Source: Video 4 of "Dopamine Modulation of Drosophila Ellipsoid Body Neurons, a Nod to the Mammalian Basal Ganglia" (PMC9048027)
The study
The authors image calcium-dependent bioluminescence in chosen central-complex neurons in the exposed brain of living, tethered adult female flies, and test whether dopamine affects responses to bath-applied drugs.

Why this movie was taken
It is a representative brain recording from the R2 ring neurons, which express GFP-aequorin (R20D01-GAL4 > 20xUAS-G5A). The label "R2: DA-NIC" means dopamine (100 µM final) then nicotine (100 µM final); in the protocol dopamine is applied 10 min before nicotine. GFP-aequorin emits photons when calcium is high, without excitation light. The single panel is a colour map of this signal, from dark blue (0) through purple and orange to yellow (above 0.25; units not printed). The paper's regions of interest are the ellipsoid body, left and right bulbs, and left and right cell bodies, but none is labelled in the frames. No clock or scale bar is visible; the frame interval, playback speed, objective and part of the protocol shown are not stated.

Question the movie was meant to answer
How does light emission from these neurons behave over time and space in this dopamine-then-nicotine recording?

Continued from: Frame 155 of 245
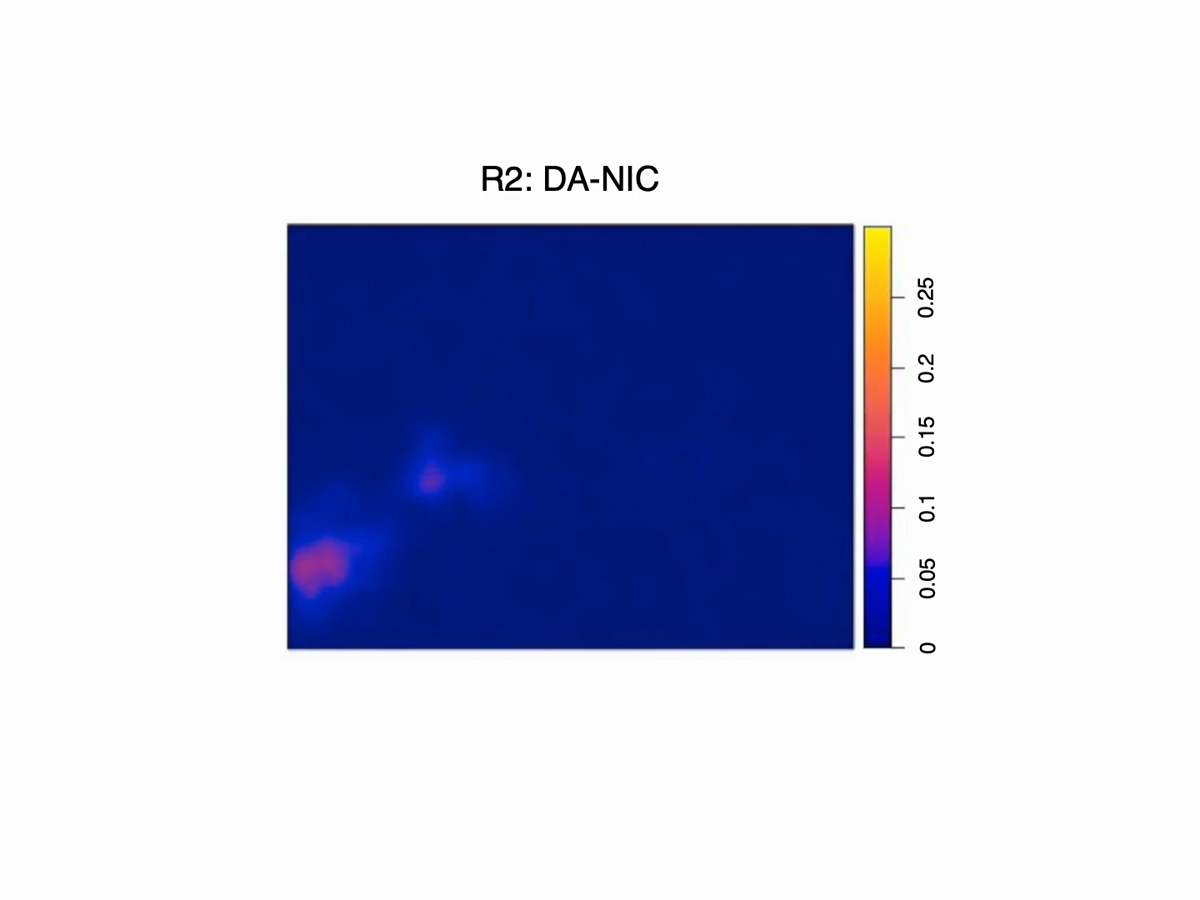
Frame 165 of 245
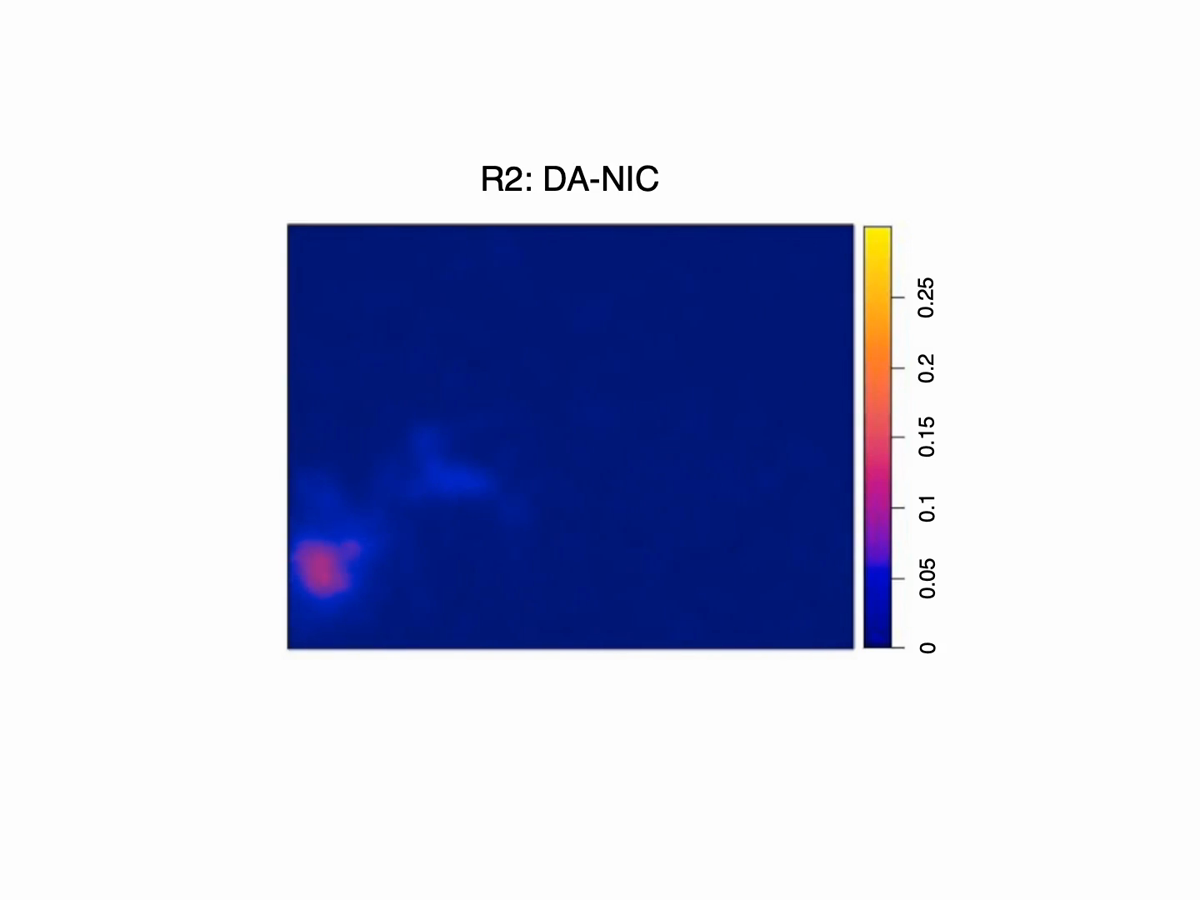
R2 dendrites in the presumed bulb lose their last distinct calcium signal, while the somata remain modestly active. The bulb's spot, about 0.07–0.08 at first, disappears in one step and stays gone, leaving a diffuse bar below 0.05 that keeps roughly the same position. So the small gain I noted last time was not a recovery. Weak calcium entry, probably fading with cholinergic drive, may now sit below the steep range of aequorin's response, although spent reporter or few photons could give the same loss.

The presumed cell-body cluster holds at about 0.1–0.12, perhaps slightly brighter. Its corner facing the bulb lights up, then shrinks back as the cluster compacts, as in earlier fluctuations. This persistence suggests that somatic clearance is slow and charged reporter remains. While the corner is lit, the faint bar reaches toward the cluster, then withdraws; weak neurite calcium is possible but unproven. The ellipsoid body axons and opposite cluster stay silent.

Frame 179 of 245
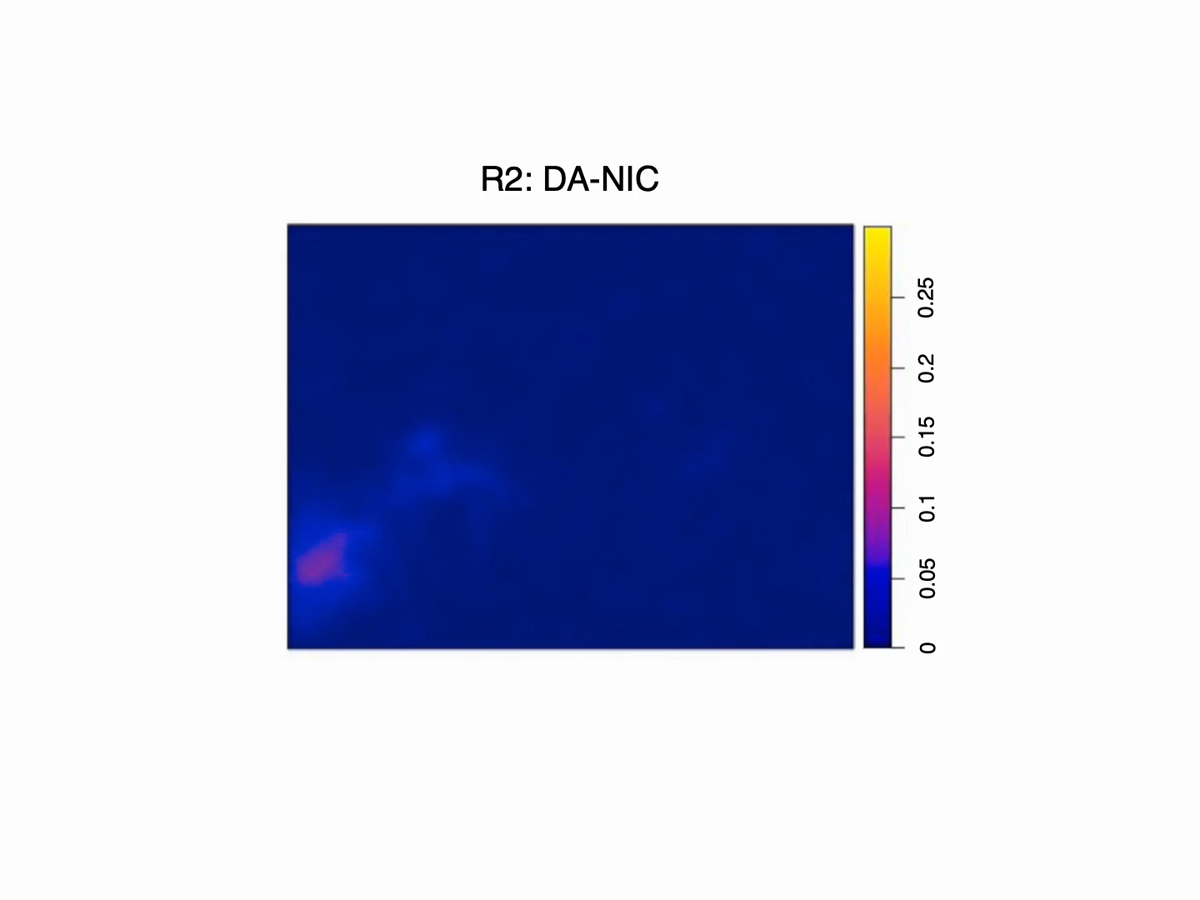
R2 somata resume a slow slide toward resting calcium. The presumed cell-body cluster falls from about 0.1 to just under 0.08: it first spreads into a broader slanted patch of slightly lower emission, then contracts to a small wedge pointing toward the bulb. The slight brightening I suggested last time therefore did not last. Clearance probably exceeds the residual entry or store release by a small margin, although dwindling charged aequorin would give the same dimming, and the change in shape alone may be photon sampling.

The presumed bulb regains no distinct signal. Its diffuse bar dims a little and ends as several weak patches, all below 0.05, so any dendritic calcium left is near the reporter's floor. A barely visible patch appears across the midline, roughly where the opposite bulb might lie, but it is too close to background to count as a response. The ellipsoid body axons stay silent.

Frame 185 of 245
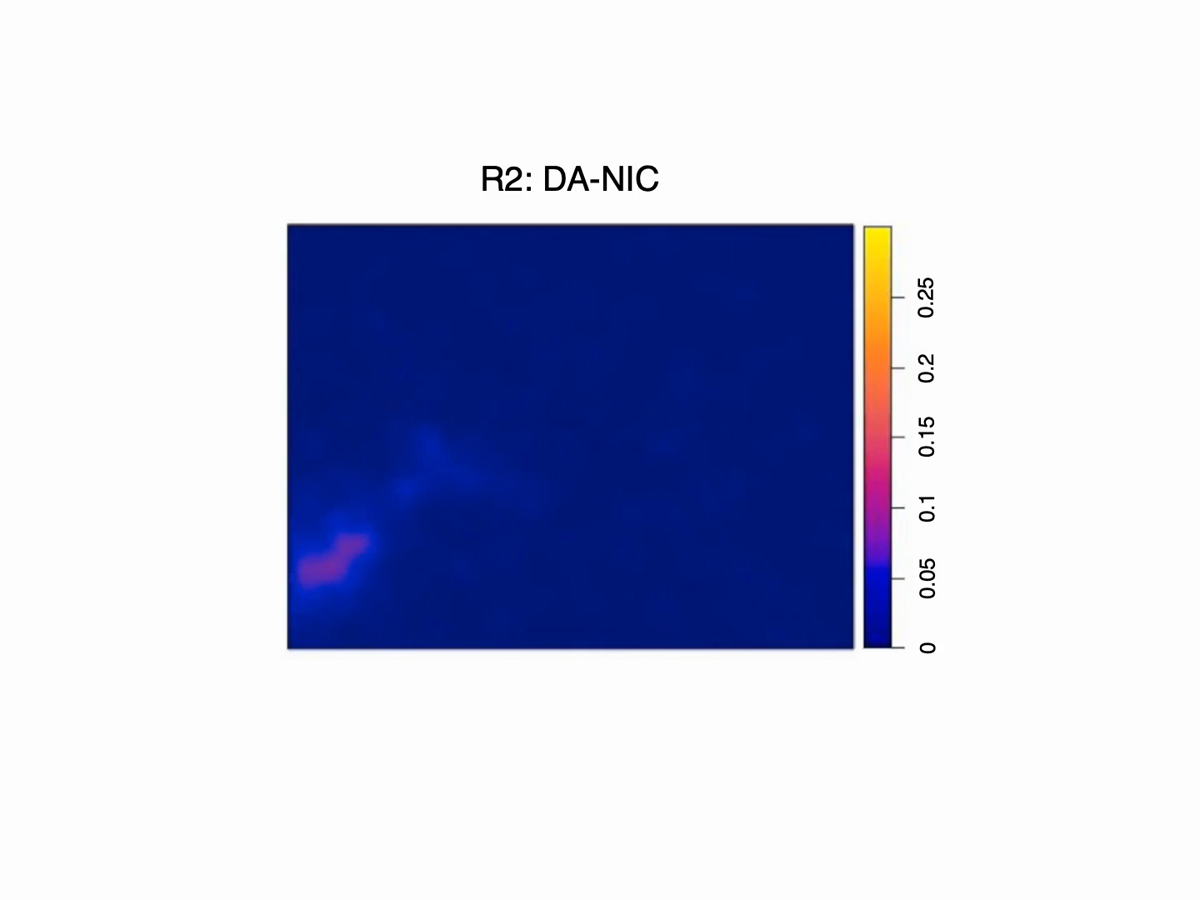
R2 somata hover at a low calcium level, with the slow slide toward rest hardly advancing. The presumed cell-body cluster stays at about 0.08–0.09. A small spot splits off its lower margin and is then lost, and the signal redraws as two joined lobes reaching toward the bulb. Because the peak barely changes, this is probably sparse photons from the same somata rather than a new group of cells being activated. Residual calcium entry or store release still nearly matches clearance, and some charged aequorin remains.

The presumed bulb stays below 0.05, but its faint patches shift and a weak point appears at its cluster-facing end. With the cluster's nearer lobe, this narrows the gap where connecting neurites should run, yet the gap remains too dim to show neurite calcium. The faint patch across the midline does not persist, supporting background over an opposite-bulb response. The ellipsoid body axons remain silent.

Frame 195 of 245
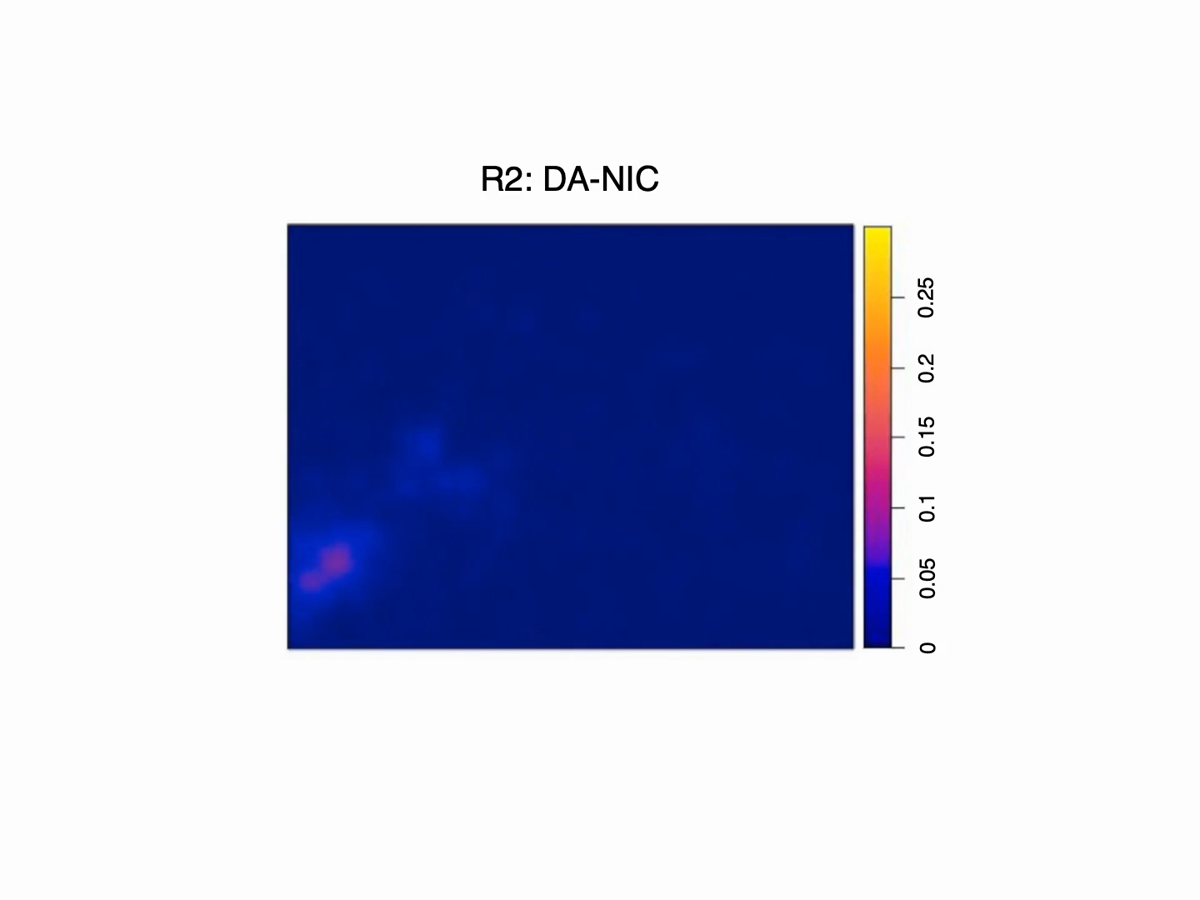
R2 somata stay on the low calcium tail with no new response, although slightly fewer of them may now emit above about 0.06. In the presumed cell-body cluster the peak holds near 0.08–0.1 while the two lobes redraw as a V against the lateral edge, then as a smaller pair of joined spots. The lobe reaching toward the bulb is gone, so it marked no lasting group of active cells. Sparse photons from the same somata probably explain the reshaping. The smaller final area would fit clearance slightly exceeding residual entry, or dwindling charged aequorin, but it is within earlier fluctuations.

The presumed bulb keeps a weak signal, still below 0.05, in roughly the same place while its patches rearrange. This persistence suggests a little residual dendritic emission rather than pure background. A faint link toward the cluster appears and weakens again, so neurite calcium remains unproven. The ellipsoid body axons and opposite side stay silent.

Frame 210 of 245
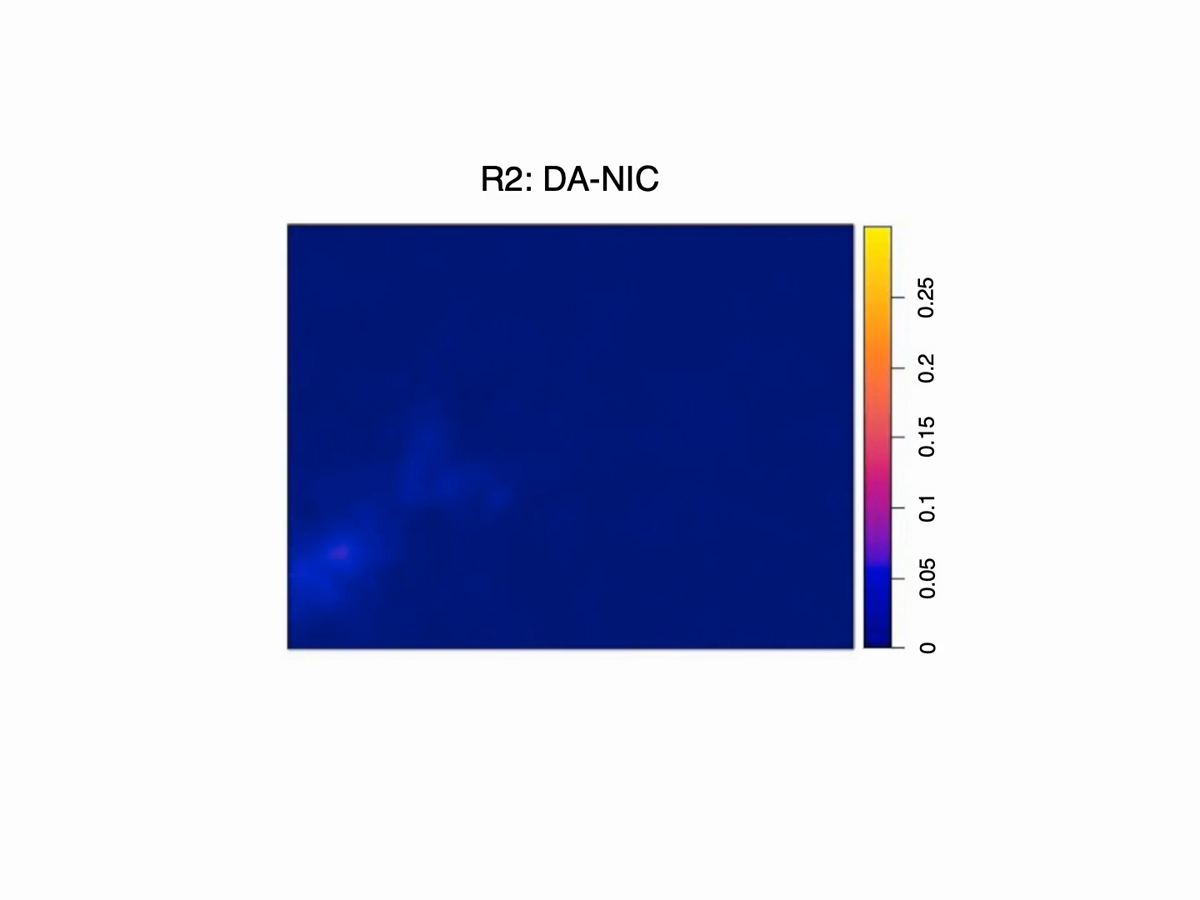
R2 somata leave the low calcium shelf and come close to the reporter's floor. The presumed cell-body cluster drops in one step from just under 0.08 to about 0.06 and stays there, with its brightest point shifting from the lateral edge to a spot nearer the bulb. Clearance probably now exceeds the last calcium entry or store release, and aequorin's steep response would turn a slight fall into this loss of light. Dwindling charged reporter would look the same. The shifting point marks no new activation, because the peak does not rise, but it shows that some somata can still emit.

The presumed bulb keeps its branched patch in the same place but dims gradually, well below 0.05. That constant position supports weak dendritic emission over random background. Faint light between bulb and cluster comes and goes, still too weak to assign to neurites. The ellipsoid body axons and the opposite side remain silent.

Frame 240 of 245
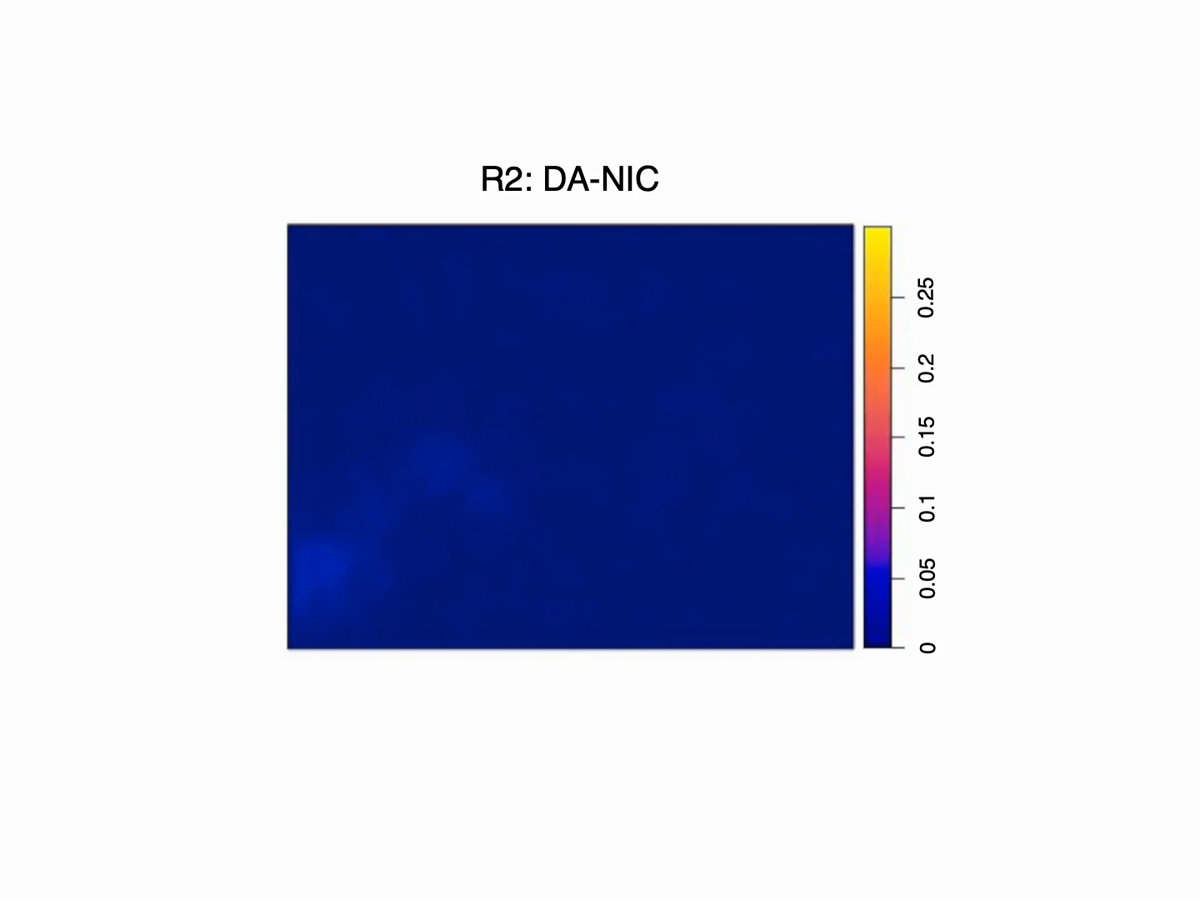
R2 somata lose their last distinct calcium signal, so the response ends in all compartments, though not quite at the starting state. In the presumed cell-body cluster, the remaining spot of about 0.06 disappears early. A diffuse patch of 0.03–0.05 then flickers without a lasting rebound. Calcium has probably fallen below the steep part of aequorin's response as clearance overtakes the last entry or store release, but spent reporter would look the same.

The presumed bulb keeps its weak patch and dims slightly by the end. Because light lingers at the cluster and bulb rather than as the diffuse central patches of the first frame, a little somatic and dendritic calcium may still be raised. A faint link between them returns, still too weak to call neurite calcium.

The ellipsoid body axons stay silent, so the visible sequence is a strong, brief axonal rise, then a slower, one-sided bulb and somatic tail. R2 neurons given nicotine alone in a companion recording show the axonal rise and a lingering bulb-side signal too, so neither needs dopamine. They show no such late somatic rise, but the matching cluster there would lie at or beyond the field's edge, so dopamine's part in it remains open.

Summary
R2 ring neurons receive input through dendrites in the bulb and send axons into the ellipsoid body, with their somata lying laterally. GFP-aequorin reports calcium steeply but is used up as it emits, so light depends on both calcium and remaining charged reporter. No clock is shown, so times are frame numbers; each image is held for about five frames.

The neurons start quiet (frame 1). Their axons then light the ellipsoid body unevenly (frames 5–24) and surge beyond the colour scale from frame 25, with the whole ring brightest at frames 30–34, probably because nicotine depolarizes the cells and opens voltage-gated calcium channels. The ring fades by frames 50–60 while one presumed cell-body cluster rises off scale and a compact signal remains in the presumed bulb beside it. The somata plateau around frames 70–80, fall to about half their peak light by frame 102, then hold a tail near 25–30% from about frame 140 to 175, with no distinct spot after frame 214. The bulb loses its distinct signal at frame 160. Pumping, receptor desensitization and reporter depletion could all contribute to the decline.

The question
The movie answers this partly. It clearly shows one response that moves between compartments: a strong, brief ellipsoid body phase (frames 5–50), then a longer one-sided phase in the presumed somata and bulb (frames 50–240). A faint opposite cluster emerges during the ring surge, peaks below 0.05 around frame 57 and fades by about frame 90. No second response follows. Frames 32, 60, 114, 165 and 240 show the main stages.

It cannot give durations in seconds, peak values above the scale or confirmed compartment identities. Drug additions are unmarked, and no separate dopamine response can be identified. The paper's companion R2 recording with nicotine alone shows a one-sided onset, an off-scale ring surge over a smaller area, and a lingering bulb-side signal. These features therefore do not need dopamine, and nicotine is their likely trigger. The nicotine-only fly shows no late, off-scale somatic phase, but the matching cluster would lie at or beyond the field's edge. One fly per condition cannot show whether dopamine changed the response.

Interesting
First, the axons brighten and fade before the somata peak (frames 35–70). In mushroom body neurons, nicotine acts in the other order: dendrites, then cell bodies, with the axonal lobes delayed [PMC4596083], and a late lobe response there depends partly on internal stores [PMC1803028]. In the nicotine-only R2 fly, one cluster instead brightens with the first arc and fades before the ring peaks, so the delay here is not a fixed property of somata. The order is clear, the mechanism a guess. Imaging with a non-consumed indicator, with tetrodotoxin or store blockers, would test it; releasing the remaining aequorin light with detergent and calcium would measure depletion.

Second, one presumed cluster far outshines its partner (frames 50–94), although axons glow on both flanks. This could be unequal activation, drug access, expression or focus, and both clusters lie at the field's edge. I am confident of the imbalance here, not of its biology. Repeated flies, reversed perfusion and bilateral GFP imaging would separate these.

Third, the brightest arc shifts around the ring (frames 15–40), and does so in the nicotine-only fly too, passing from one flank over the joining arc to the other. The ring hardly moves here, so the shift is probably real; confidence is moderate. Axon segments may regulate calcium separately, or R2 cells of the two hemispheres, each weighted toward its own side of the ring, may respond at different times. Faster imaging with a structural marker, ideally in single R2 neurons or one hemisphere at a time, would test this.

